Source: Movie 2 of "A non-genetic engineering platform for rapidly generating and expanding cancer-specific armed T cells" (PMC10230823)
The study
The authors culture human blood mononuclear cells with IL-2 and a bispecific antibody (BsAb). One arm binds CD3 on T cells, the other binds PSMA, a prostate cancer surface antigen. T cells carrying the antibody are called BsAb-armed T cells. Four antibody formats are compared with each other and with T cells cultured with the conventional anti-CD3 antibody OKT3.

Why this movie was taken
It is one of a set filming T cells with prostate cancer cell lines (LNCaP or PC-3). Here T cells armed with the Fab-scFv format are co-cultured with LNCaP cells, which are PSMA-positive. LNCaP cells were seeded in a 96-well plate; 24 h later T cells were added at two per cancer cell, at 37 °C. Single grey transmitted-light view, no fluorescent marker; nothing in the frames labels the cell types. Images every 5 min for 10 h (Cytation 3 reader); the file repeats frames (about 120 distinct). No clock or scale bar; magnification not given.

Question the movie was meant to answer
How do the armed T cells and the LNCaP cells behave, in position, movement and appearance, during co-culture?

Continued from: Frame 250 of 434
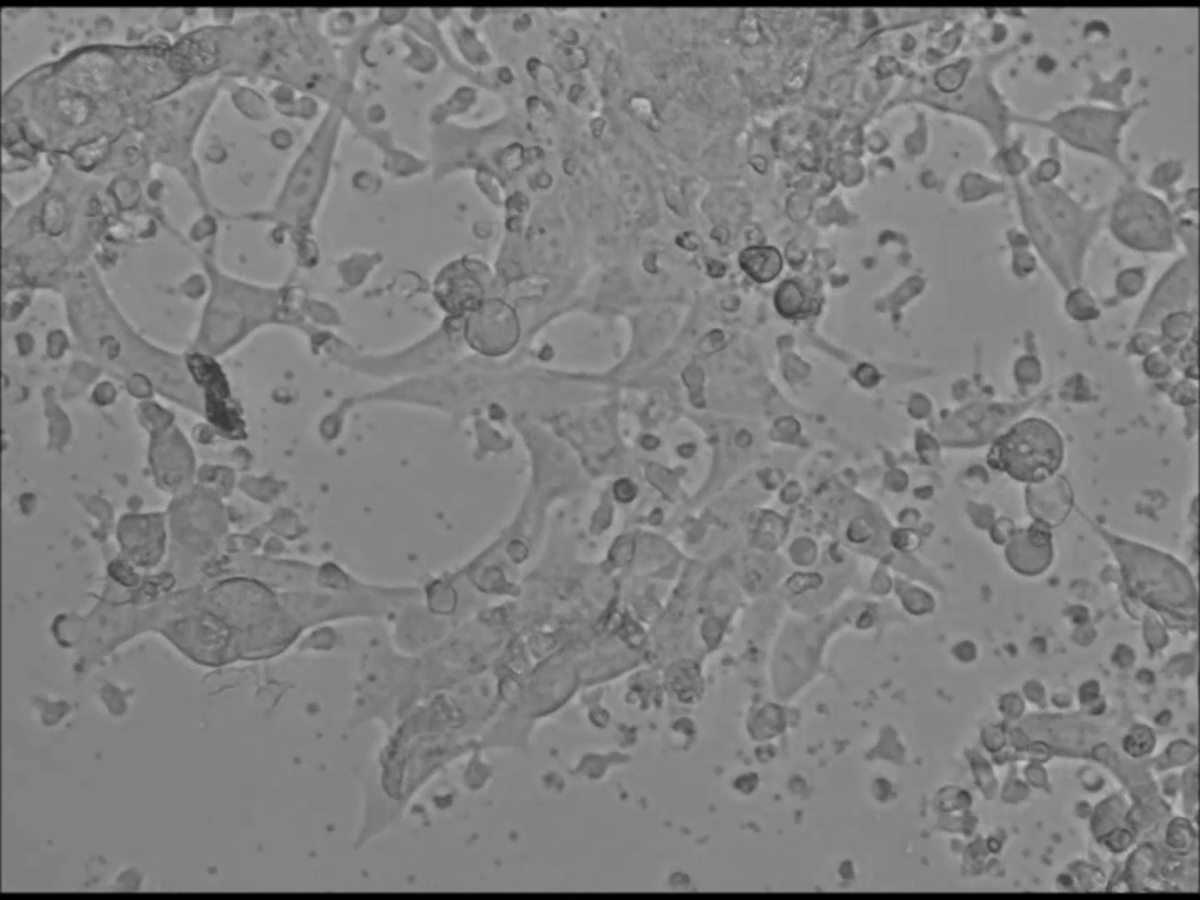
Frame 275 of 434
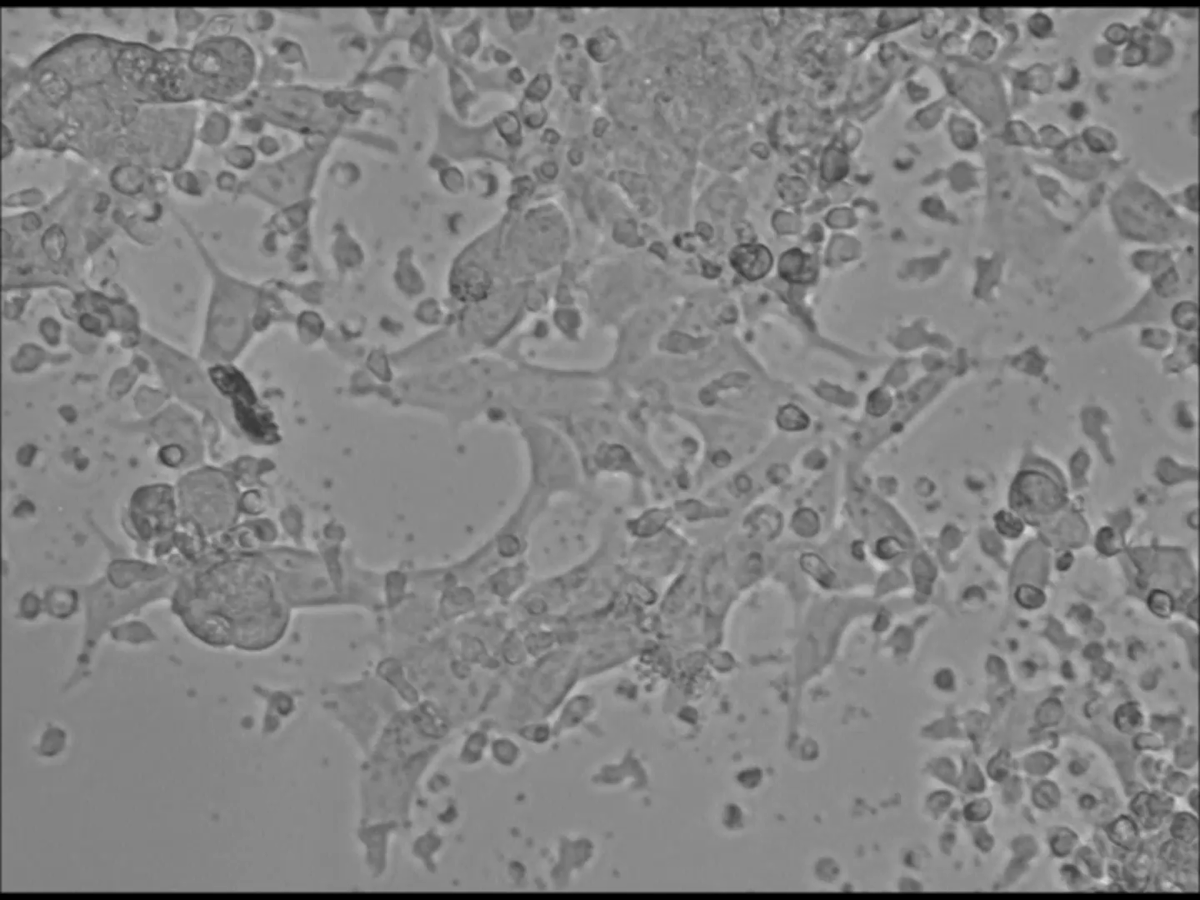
Over roughly 35 minutes the LNCaP daughters re-spread, and a third sphere probably divides. At the upper right, the sphere's contents draw within about five minutes into a knobbly mass beneath a clear, rounded cap. The mass then smooths into a smaller sphere, with the cap reduced to a crescent that widens late. Two daughters stacked one above the other would look like this, and cells often bleb as they divide; a blistered, injured cell is the alternative. A small dark body stays beside it.

The other new pairs behave as living cells. By the central sheet the pale daughter flattens early, and its partner joins a long outline attached to the sheet, with a round, speckled body lying on or in it. Below the upper right sphere, one daughter becomes elongated and tapered late, while the paler one stays attached beside it.

One LNCaP cell nearby lengthens into a thin spindle and another spreads very flat. In the lower left clump a pale cell rounds beside a dark, granular, angular one that stays compact and may be dying, and the clump bulges into lobes late. T cells grow denser around the lower corner clump and upper sheet.

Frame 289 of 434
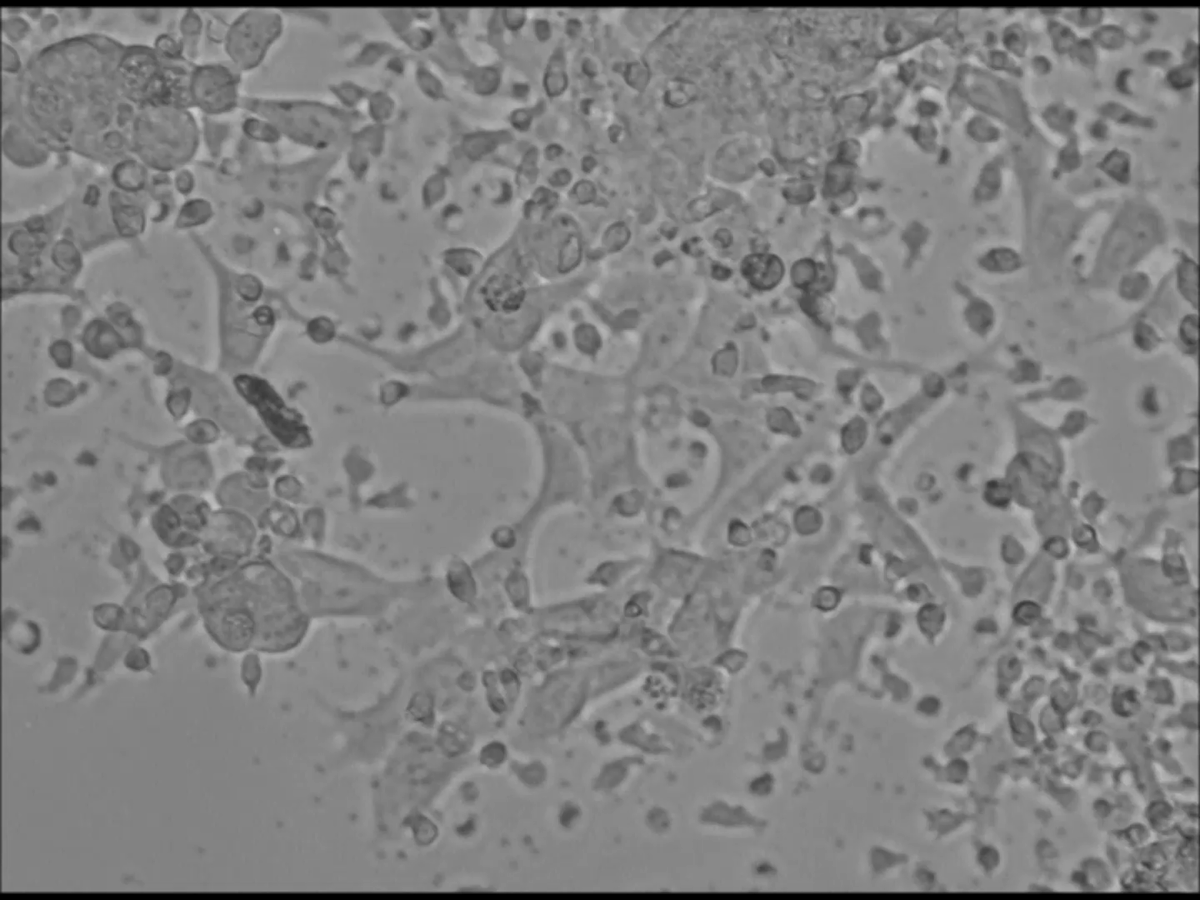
Over about 20 minutes two more LNCaP cells divide while earlier daughters spread. In the lower left clump, the pale round cell splits into two beside the dark granular one, which instead grows rounder and denser, as a dying cell might. At the tip of the upper left clump, a rounded cell shows a bright band across its middle and then becomes two bodies, one lifting away as an oval cell. Another cell on the lower side of that clump rounds up, and one rounds at the top of the central sheet.

At the right, the crescent over the upper sphere steadily draws out into a tapered process, so a second, living cell lies there. A re-spreading daughter is the best explanation, and its partner stays domed. Spreading needs working actin and adhesions. A dark body remains against the pair, but as it never crawls it may be debris.

Below the central sheet, granular material gathers into two knobbly bodies, probably dying cells or debris.

T cells keep crawling and changing shape among these dividing cells, with no uniform arrest.

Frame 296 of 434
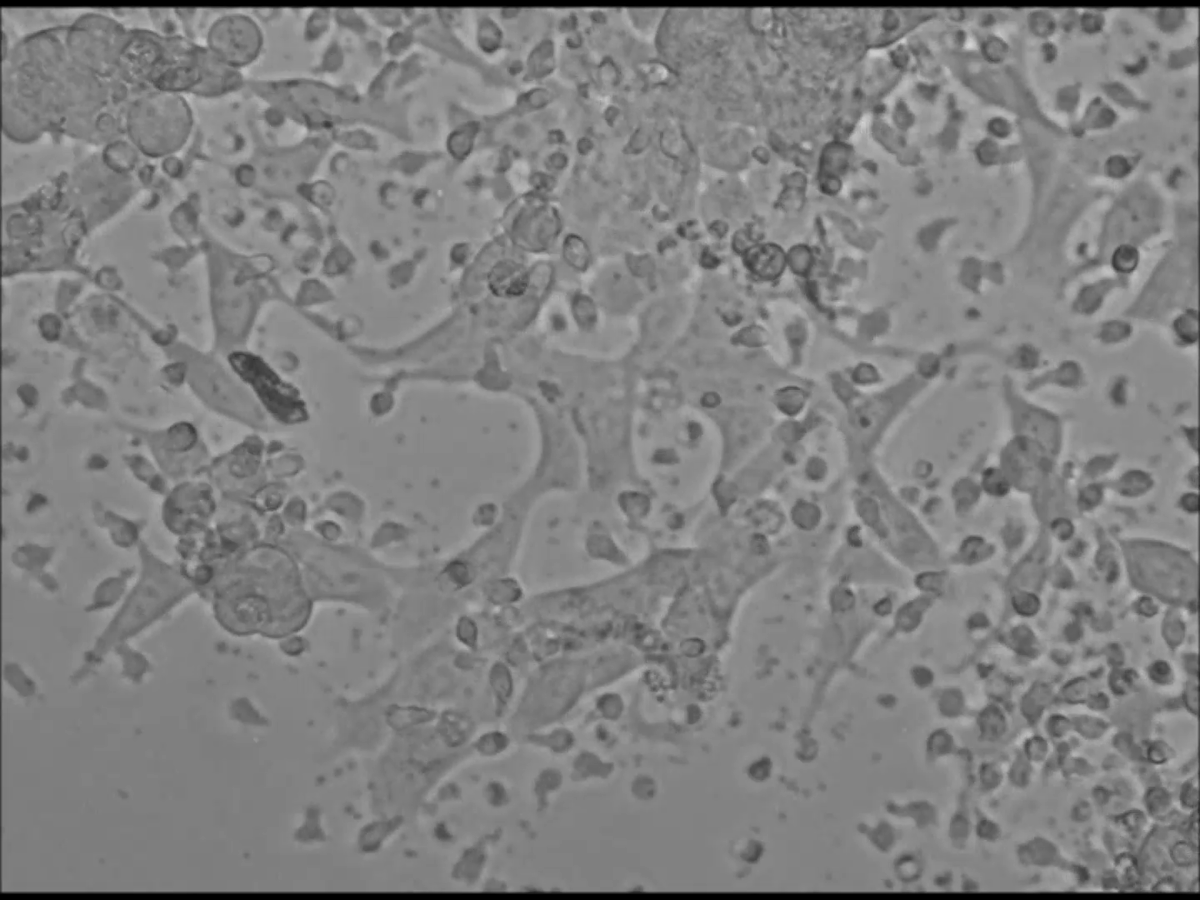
Over about 10 minutes, one cell body probably lyses while nearby LNCaP cells finish dividing. At the left, a compact dark pair near the tip of a spindle-shaped LNCaP cell keeps its form for the first half, then within about five minutes a pale, flat disc with a granular centre occupies its place. Membrane rupture with loss of dense cytoplasm would fit, but a monocyte or macrophage flattening could look similar, and I cannot tell which cell type it was.

The spindle cell beside it stays spread. So does the triangular cell above, although small cells, probably T cells, cross both and soon shift position, suggesting scanning contacts.

At the tip of the upper left clump, the new daughters part ways: one sinks back and flattens along the clump while the other stays a smooth sphere. The cell on the lower side of that clump is now fully round, and so is the one atop the central sheet, both probably in mitosis. In the lower left clump, the two cells from the recent division stay attached beside the dark round body, one of them angular, so they are re-spreading unevenly.

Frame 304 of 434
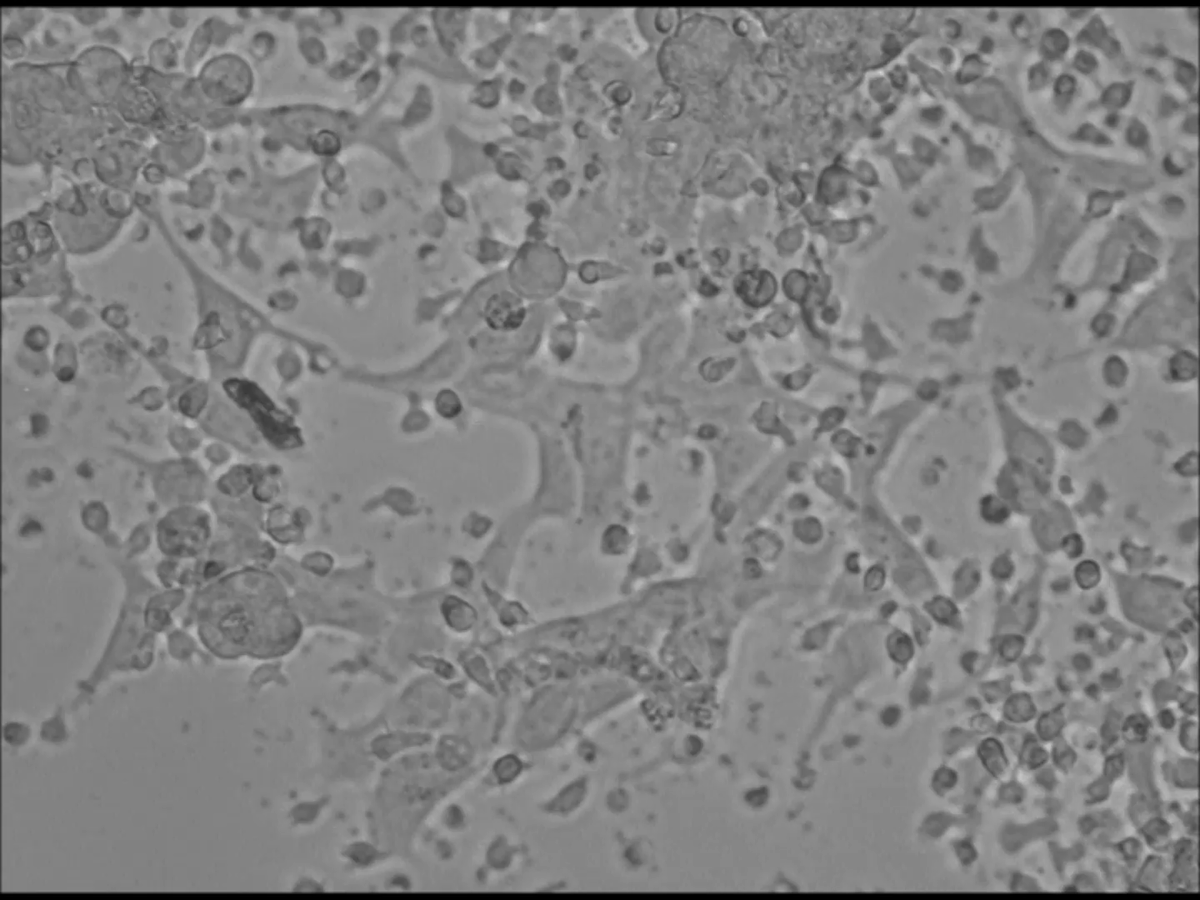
LNCaP cells keep dividing and remodelling over these 10 minutes or so, and no new death is clear. On the lower side of the upper left clump, the round cell gives way to two smaller bodies side by side, one with bright vesicles beside it, the third division in this part of the layer within half an hour. The triangular cell at the left lengthens fastest: within about five minutes a thin process links it to the upper left clump and then persists, even with a probable T cell on its body. That needs working actin and adhesions, so contact has not disabled this cell.

The sphere atop the central sheet stays round, with small cells touching it; mitosis is likely, injury possible. At the right, the tapered cell and its domed partner persist, still flanked by the immobile dark body.

Small cells, probably T cells, now lie along the lower left anchored cell, which has narrowed but kept its tail. Elsewhere a dark round cell leaves an LNCaP edge, another brief contact. The suspected lysed disc persists only as a faint granular patch, slightly favouring remnants over a flattened macrophage, although focus shifts.

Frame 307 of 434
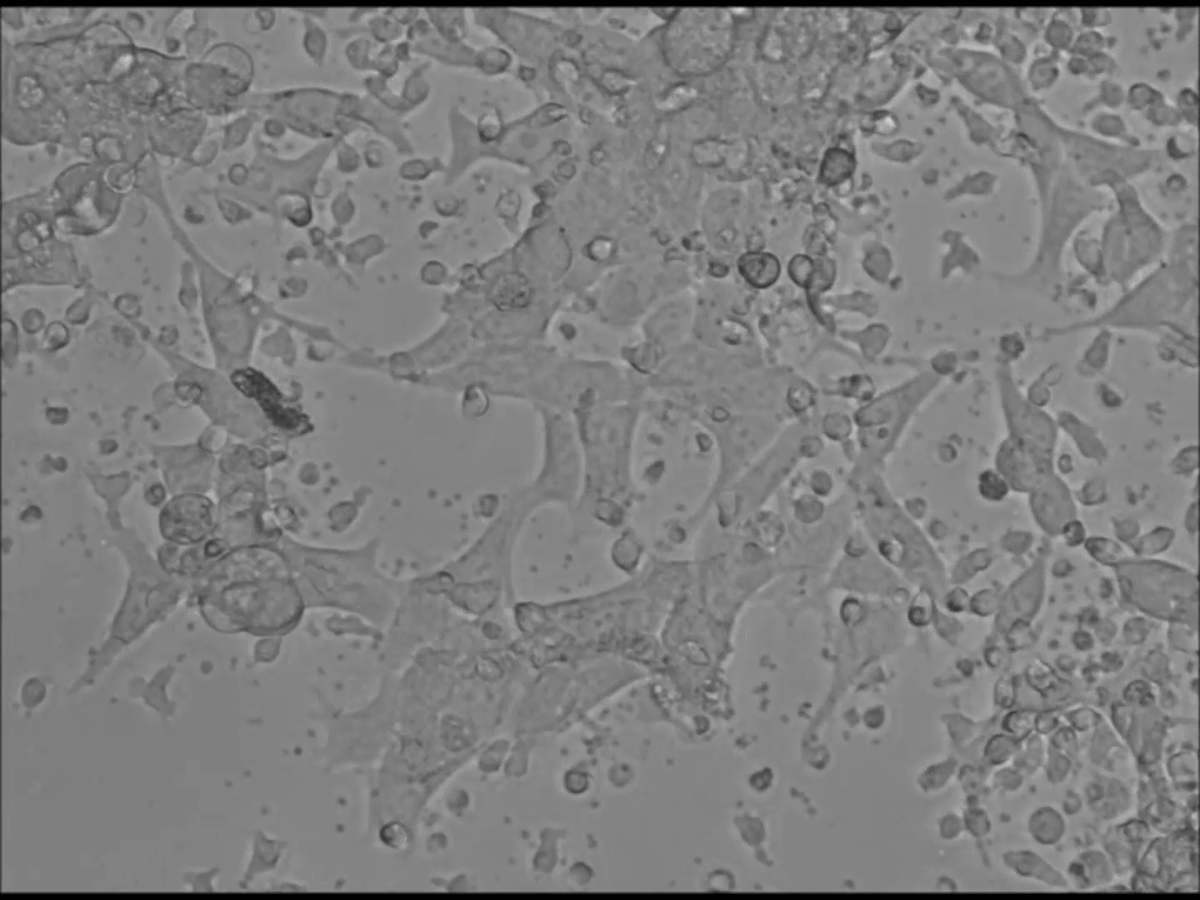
Within about five minutes, one LNCaP cell flattens and others stay round. The sphere atop the central sheet gives way to a tapered, domed outline joined to that sheet, so it is re-spreading. It had been round for about 40 minutes, the time its neighbours take to divide. A second daughter is not resolved here, but one lying beneath would be hard to see, so division is likely and transient contraction remains possible.

Beside the upper left clump, the daughter that stayed round now looks like a pale balloon over denser contents. Its sister lies flattened at the same place, so two overlapping cells explain this better than a membrane lifting away, and sharper focus exaggerates the thin rim. Just below the clump, a large cell rounds with a bright vacuole inside. That could be mitotic entry in a vacuolated cell or membrane distress, and I cannot call it death.

At the right, the tapered cells around the former sphere stay spread with the dark body still attached. Probable T cells in the open spaces change position and shape, so many still crawl instead of settling on targets.

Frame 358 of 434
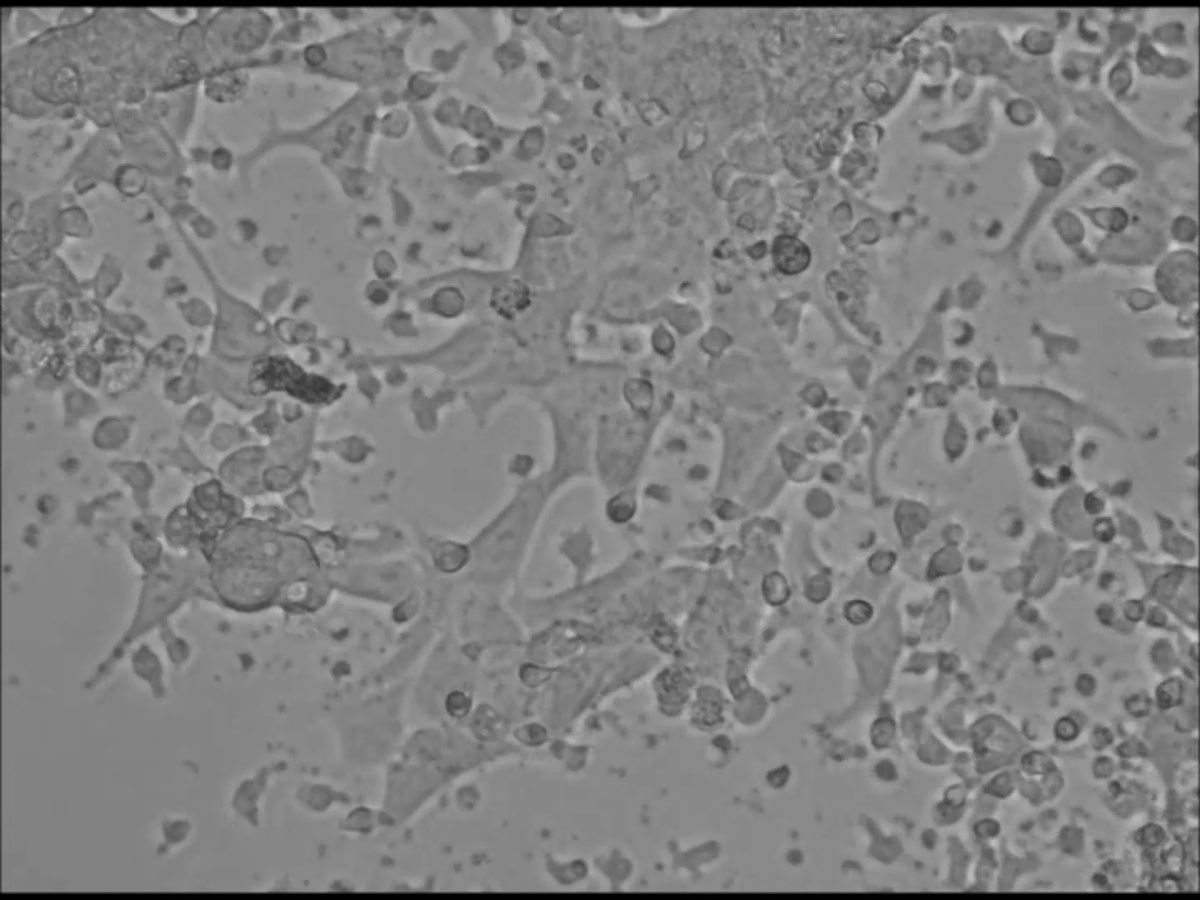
Over about 70 minutes the LNCaP layer at the left edge goes on dividing, and one compact body breaks down. Below the upper left clump, the rounded cell with the bright vacuole stays spherical for about 20 minutes, then becomes two, and the daughters flatten onto the clump and beside the left-edge cells. In the lower left clump, the dark round body turns into several dark, granular lobes, an apoptosis-like break-up among probable T cells.

In the last 10-15 minutes a vesicle-filled, granular cluster enters from the left edge of the view and comes to lie over spread cells there, hiding a long tail. Because it arrives from outside, it is better read as debris from a dead cell, or a debris-laden clump, than as cells bursting in place. The pale cells beside it remain.

In the central sheet, the round speckled body persists on a spread cell. The spindle cell stays anchored, and its triangular neighbour keeps a long process to the clump.

At the right, the former sphere's pair stays attached as a dome with a tapered edge, while the dark body beneath it splits into beads, so it was probably debris or a dying cell. Probable T cells now crowd the left spaces, and many still crawl.

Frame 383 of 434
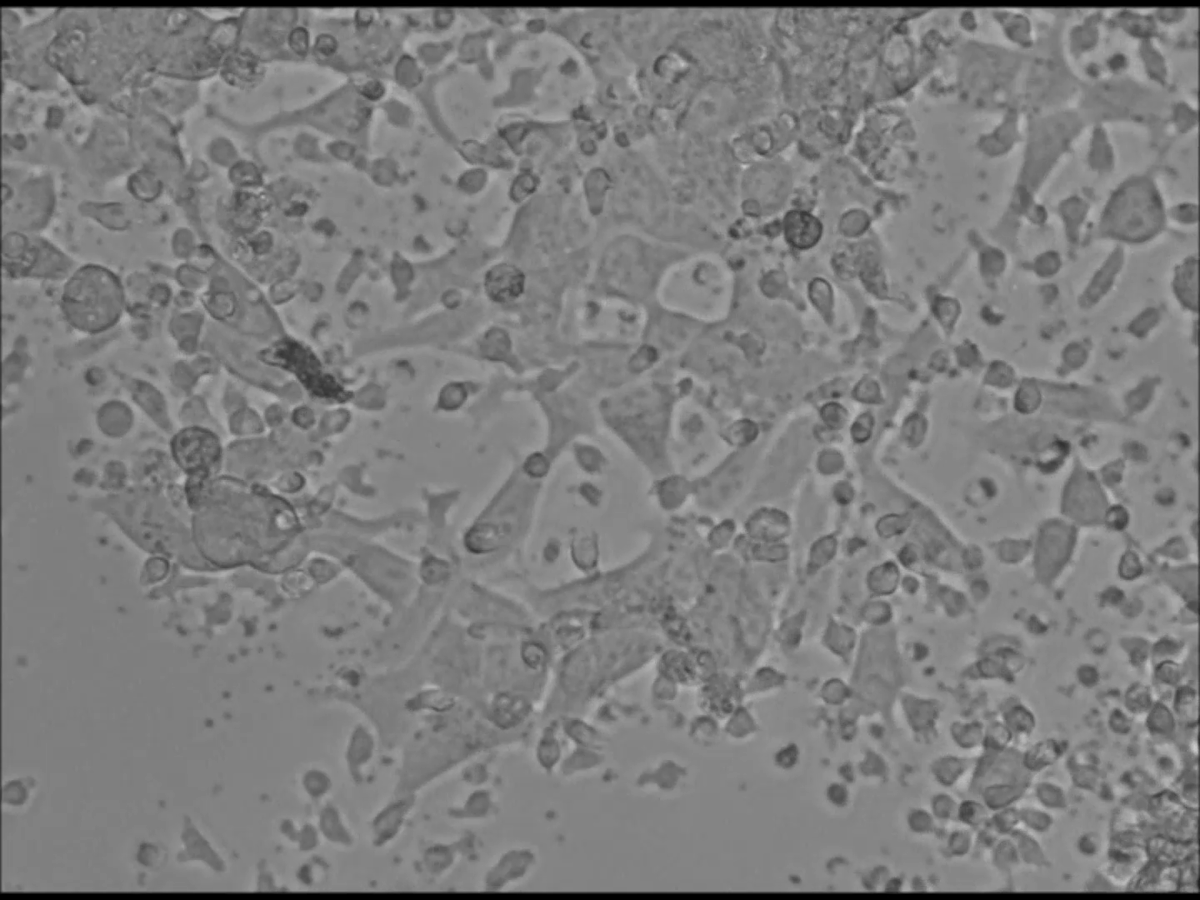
At the left edge, debris and living LNCaP cells separate over these 35 minutes or so. The vesicle-filled cluster shifts within about five minutes to beside the spindle cell's neck, a distance of more than one cell, then persists as a loose granular group. Such a jump fits a loosely attached clump carried by flow or by T cells. Where it lay, a tapered LNCaP cell is still in place, so the layer beneath survived. Beside it a granular oval cell contracts and ends as a smooth sphere, which could be mitotic entry or injury.

The spindle cell and the cell above it stay connected, first with a shorter neck and then as a longer spindle, so adhesion still works. In the lower left clump, the lobed dark body compacts into a single dark, vacuolated sphere, more likely a dying cell than a dividing one because it is dense and has already fragmented. The anchored cell beneath withdraws its long tail late and quickly.

The central sheet loses continuity late: a bridge detaches from the lower cells and a new gap opens above. Tension or failing adhesion could explain both. Probable T cells crowd the lower corner clump, but many still crawl elsewhere.

